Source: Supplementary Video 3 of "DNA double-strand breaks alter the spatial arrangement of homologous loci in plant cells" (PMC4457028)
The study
The authors use live-cell imaging of Arabidopsis thaliana roots to follow where a tagged chromosomal site and its homologous copy lie in the nucleus, first in normal growth and then, in other experiments, after DNA damage.

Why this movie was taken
It is part of the basic description of undamaged roots. It shows one interphase nucleus in the elongation zone of a seedling root, 5 days after germination; a companion movie shows a meristematic zone nucleus. The plant expresses lacO/LacI-EGFP (green): the EGFP-tagged repressor binds an operator array inserted at one genomic site, so each bright dot marks one of the two homologous loci. There is no second colour marker. Single panel, spinning-disk confocal; z-stacks with 0.5 µm steps were taken every 10 min for 60 min (7 frames). How each stack was turned into a frame is not stated. No clock or scale bar is visible in the frames seen.

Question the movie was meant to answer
How do the positions of the two tagged loci, and the distance between them, behave over time in an interphase nucleus of the elongation zone?

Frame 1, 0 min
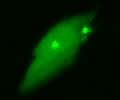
This is the nucleus of a root cell in the elongation zone, where cells have generally left the division cycle, grow lengthwise and often endoreduplicate. LacI-EGFP evidently exists in two pools. Unbound repressor fills the nucleoplasm and outlines the nucleus, while repressor concentrated on the lacO array marks the same site on each homologous chromosome. In Arabidopsis interphase nuclei, chromosomes occupy separate territories and homologues are mostly unpaired. Chromatin usually jiggles within a confined volume, limited by polymer linkage, crowding and attachments such as those at the nuclear envelope. The hour of imaging asks whether the two loci hold their places and spacing or wander.

At the start the homologous loci are clearly unpaired, separated by roughly a third of the nucleus's length. One lies well inside the nucleoplasm as seen here; the other lies near the edge toward one end, in a dimmer, uneven region that may be a fold or lobe of the nucleus or a compartment that excludes free repressor. The nucleus is a tapered spindle, as is common in elongating cells. Each locus forms a single compact focus, so any replicated copies are too close to resolve. Depth is not visible, so the true separation could be larger.

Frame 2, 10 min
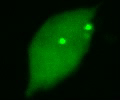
The nucleus itself has changed more than the arrangement of its loci. In ten minutes it went from a narrow, long-tailed spindle to a broader lens with short pointed ends, about 40% wider but no longer, either by deforming or by rolling about its long axis to show a wider face. In other Arabidopsis work, myosin XI-i, linked to the nuclear envelope and acting with actin, moves and shapes nuclei (PMC3982112, PMC8222917). That machinery may act here, though it is not labelled.

Measured from the nucleus's centre, the end locus hardly moves while the inner one shifts by nearly a focus-width toward it, shortening the projected separation by about an eighth. Most of that shift runs along the nucleus's long axis, which rolling alone would not produce, so uneven reshaping, tilt or local chromatin motion must contribute. It is not evidence of pairing. The end locus stays at the edge, beside the same faint patch, now in more continuous nucleoplasm. This favours a fold or lobe over a stable compartment that excludes repressor.

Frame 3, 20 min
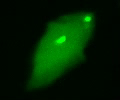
The two homologous loci stay unpaired, and their projected separation grows by roughly a seventh, cancelling the earlier approach almost exactly. That fits fluctuating positions better than progressive pairing. This time the end locus does most of the moving, while the inner one barely shifts. The end locus stays near the nuclear margin as that end changes shape, so it was probably carried along with its surroundings. The faint patch travels with it, which suggests a local chromatin or nuclear feature, though its identity is unknown.

The inner locus has stretched from a round focus into a short rod, about twice as long as wide, lying between the nucleus's long axis and the line to its homologue. Replicated copies may have partly separated, or the array's chromatin may have extended; motion during the z-stack could also smear it, although its homologue stays compact. One frame cannot decide.

The nucleus is narrower and angular, with a new side bulge, suggesting uneven forces on its envelope, perhaps from the cytoskeleton, or a changed orientation.

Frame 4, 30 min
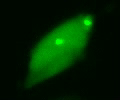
The homologous loci hold their spacing while the nuclear envelope reshapes around them. Their projected separation changes by only a few per cent, within what a slight tilt or measurement error could produce. Measured from the nucleus's centre, the inner locus hardly moves and the end locus shifts by less than half a focus-width, so neither locus travels far through the nucleus. The earlier approach and retreat, of about an eighth, look like fluctuation with no trend toward pairing.

The inner locus has shortened from a rod to a compact focus with a faint extension on one side. This reversal argues against lasting separation of replicated copies; transient stretching of the array's chromatin, rotation of an elongated array or smear during the stack fits better.

The nucleus has lost its angular shoulder and most of its side bulge, returning to a smoother spindle. The flank drew closer to the inner locus without displacing it much, so that locus probably isn't tethered there. The other locus remains at the nuclear end, its faint patch still alongside but now nearly merged with it.

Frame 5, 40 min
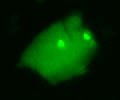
The nucleus undergoes its most drastic reshaping so far, and the spacing of its loci changes with it. The spindle, more than twice as long as wide, has become a broad, several-cornered body only about 1.3 times as long as wide, with a cleft setting off a blunt lobe near the end locus. Uneven cytoskeletal pulling or pressing on the envelope could do this; in onion cells, F-actin lies in nuclear grooves (PMC8222917). Rotation may also have revealed lobes previously hidden in depth.

The inner locus holds its place relative to the nucleus's centre, while the end locus moves about two focus-widths, cutting their projected separation by a fifth. The end locus is still at the margin, now beside the new lobe. Its surroundings did not move as one rigid piece: the line joining the loci swings by about 20°, whereas the faint patch, if it is the same feature, swings about 50° around the end locus the other way. That end of the nucleus was therefore deformed locally, tilted or rolled, not just turned in plane, and tilt could contribute to the shortening. The loci remain about four focus-widths apart, so this is not pairing.

The inner locus is compact again, its slight elongation differently oriented, which further weakens lasting separation of replicated copies.

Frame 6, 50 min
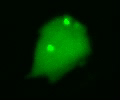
The nucleus probably turns in the image plane while still reshaping, so both homologous loci move far without coming together. The line joining them swings by roughly 45°. The faint patch swings around the end locus, and the nearest long flank of the nucleus turns, both in the same direction by about 30°. That shared turn points to whole-nucleus rotation rather than independent travel through chromatin, perhaps driven by cytoskeletal forces on the envelope. Rotation is not the whole story: the cleft and blunt lobe have given way to a smooth, rounded margin, so the envelope also deformed or tilted.

The end locus moved about twice as far as the inner one, as expected for a locus at the rim, and it remains peripheral. The projected separation rises by about a sixth, recovering more than half of the 40-min loss, so that shortening was not the start of pairing. The patch now lies farther from the end locus, so the two are neighbours rather than one rigid structure. Both loci remain compact foci.

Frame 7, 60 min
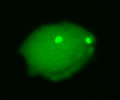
The nucleus turns back the other way, carrying both homologous loci about 60° in ten minutes almost as a rigid body. The line joining the loci and the line from the end locus to the faint patch swing by nearly the same angle in the same direction, the separation of the loci and the distance from the inner locus to the patch change by only a few per cent, and the distance from the end locus to the patch by about a tenth. Independent chromatin movement would be unlikely to preserve that triangle. The outline turns in the same sense, by roughly 45°, which supports rotation of the whole nucleus. Torque from actin and myosin on the envelope is a plausible cause; without cell outlines, rotation of the cell itself can't be excluded.

The envelope still deforms: the pointed projections shift around the margin, and a dim groove now sets off a thin rim, probably a fold. The end locus moves about twice as far as the inner one yet remains peripheral, and both stay compact.

Over the hour, the projected separation fluctuates by up to about a fifth between frames without progressive pairing. The largest changes in position, at 50 and 60 min, therefore report mostly nuclear motion; slower chromatin motion and depth remain unresolved.

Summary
LacI-EGFP bound to lacO arrays marks one site on each of two homologous chromosomes, while unbound repressor outlines the nucleus. Chromatin is usually confined by polymer linkage, crowding and attachments, so a locus can travel far when the nucleus itself moves. Over the hour the homologues remained unpaired, one inside the projected outline and one near its margin. From 0 to 30 min the nucleus changed between spindle, lens and angular forms, while the loci shifted modestly. The inner locus stretched into a rod at 20 min and largely recovered by 30 min. At 40 min the nucleus broadened from a spindle more than twice as long as wide to a body about 1.3 times as long as wide, a shape it kept, and the loci were closest together in projection. The faint patch also changed its angle to the two loci then, and roughly kept the new arrangement. By 50 min the loci had separated again as the nucleus turned. By 60 min the loci and patch had swung about 60° back the other way, nearly as a rigid triangle. Cytoskeletal forces on the envelope probably drove this, but the movie shows no cytoskeleton or cell outline.

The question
The movie answers this partly. In this nucleus, both loci change position, but their projected separation varies within a limited range, ending about an eighth below its starting value although the nucleus became about a quarter shorter. It is nearly equal at 0, 20 and 30 min, shortest at 40 min, and similar at 10, 50 and 60 min. The loci never come together. The last two frames show most clearly that large displacement can occur with little change in spacing, so much of the movement reflects the nucleus. In the companion meristem nucleus, which stays round, the separation varies by only about 7% over the hour and the line joining the loci by about 3°, against about 25% and 60° here. True three-dimensional distance is unavailable, ten-minute sampling misses faster motion, and one nucleus from each zone cannot establish a general difference.

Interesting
The nuclear contents rock rather than turn steadily: the line joining the loci swings about 20° one way at 40 min, 45° the other way by 50 min and 60° back by 60 min, and the outline turns in the same sense each time. Opposing cytoskeletal pulls or cell movement could do this. I'm fairly confident of the last reversal, less of the first, when the nucleus also deformed strongly, and not of the cause. Image envelope, actin and cell-outline markers at shorter intervals, with actin inhibition or myosin XI-i mutants, whose nuclei stay rounder (PMC8222917).

The inner locus briefly forms a rod at 20 min. Its array chromatin may have extended, or replicated copies partly separated; smear is possible. Fixed-tissue work on Arabidopsis nuclei reports both elongated segments and separated sister copies (PMC4230181). My confidence in a chromatin change is low. Fast three-dimensional imaging with a replication marker would help.

One homologue stays near the projected margin beside a faint patch, although their spacing and angle vary. It may have a lasting envelope association, with the patch a nearby fold or chromatin feature. The association in projection is clear; attachment is speculative. Envelope and chromatin markers across many nuclei, including mutants lacking envelope-chromatin linkers, would test it.

